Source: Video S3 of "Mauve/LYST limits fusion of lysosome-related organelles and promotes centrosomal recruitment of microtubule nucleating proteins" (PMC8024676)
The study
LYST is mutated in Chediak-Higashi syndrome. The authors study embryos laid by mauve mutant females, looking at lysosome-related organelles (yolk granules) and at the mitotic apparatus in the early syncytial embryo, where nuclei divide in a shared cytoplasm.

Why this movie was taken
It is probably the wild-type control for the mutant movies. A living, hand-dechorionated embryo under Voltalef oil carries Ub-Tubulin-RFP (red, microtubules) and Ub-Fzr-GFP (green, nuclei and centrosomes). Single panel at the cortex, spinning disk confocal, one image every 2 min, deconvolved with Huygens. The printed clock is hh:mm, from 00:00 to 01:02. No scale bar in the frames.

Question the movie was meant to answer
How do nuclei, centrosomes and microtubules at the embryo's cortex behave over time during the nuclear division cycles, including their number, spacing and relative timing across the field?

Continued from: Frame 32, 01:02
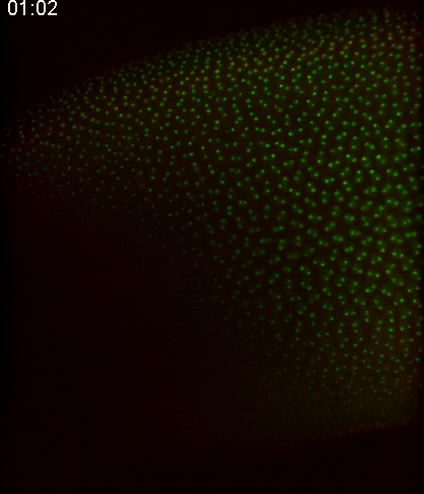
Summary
The syncytial embryo runs its nuclei on a shared cytoplasmic clock. CDK1 activity, inferred here, rises and falls, while each nucleus's two centrosomes build its spindle and help space it from its neighbours. Four mitoses occurred, probably cycles 10–13. In each, nuclei swelled, released Fzr-GFP, formed bipolar spindles, elongated them and re-formed as two daughters without visible cytokinesis. Spindles stood at 00:04, 00:14 and 00:28, then passed in a broad wave between 00:46 and 00:54. Mitotic exits at 00:08, 00:18, 00:32 and 00:54 put successive cycles at 10, 14 and 22 minutes. Most added time lay in interphase and mitotic entry, as expected when the DNA checkpoint and Chk1 are progressively engaged (PMC8228447). After 00:54 the array converged on the late-dividing centre-right, centrosomes separated slowly and no spindle formed through 01:02, fitting early cycle 14. A few nuclei failed: one apparently did not divide at 00:08 and was lost from its centrosomes, and another was blocked at 00:28.

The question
The movie answers this largely, but not completely. Cortical nuclei roughly double at each exit, and their spacing tightens while remaining fairly even (00:00, 00:10, 00:22, 00:34). Nearly every interphase nucleus has two centrosomes, which form the poles of one spindle and split again around exit (00:08, 00:18). Early divisions look nearly synchronous; later ones run as waves led by the left and flanks (00:26, 00:30, 00:46–00:54), with a final lag of about 2–4 minutes. Two-minute sampling, unlabelled chromosomes, and tilt or focus changes limit timing, segregation and late counts. One embryo, probably but not certainly wild type, cannot establish a norm.

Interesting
1. Four centrosomes left by the failed division kept Fzr and, in interphase, as much core tubulin as their neighbours (00:20–00:24), yet built no asters at mitosis (00:14, 00:28, 00:46). They missed one splitting, but two split at 00:32, giving six. Losing the nucleus thus blocked mitotic maturation more than splitting. In the companion mutant movie, free centrosomes also multiply into clusters. Confidence is high for the behaviour through 00:28 and fairly high for the six, but low for the cause: inactivation, or need for a nearby nucleus. Imaging histone with Centrosomin or γ-tubulin, in control and Chk2 mutant embryos, would test this.

2. One small nucleus retained Fzr without a spindle among mitotic neighbours (00:22–00:28), so mitotic entry may be vetoed locally, perhaps by DNA damage or incomplete replication. Confidence is moderate for the block, low for the mechanism. Inducing damage in single nuclei with a laser while imaging PCNA and a CDK1 sensor could test it.

3. Centrosomal Fzr brightens at anaphase and exit, even beside dim metaphase poles (00:06, 00:16, 00:30, 00:48–00:54), and probably on the orphan centrosomes too. In fly neuroblasts it falls to a minimum at metaphase and returns after anaphase; its interphase centriolar localisation depends on Spd2 (PMC5007356). The pattern here could reflect recruitment as CDK1 falls. Endogenous Fzr is not detected at this stage, so it shows what the tagged protein can do, not a normal role. Confidence is fairly high for the pattern, moderate for the cause. FRAP and Fzr lacking CDK1 sites, alongside a focus-independent centriole marker, would test it.

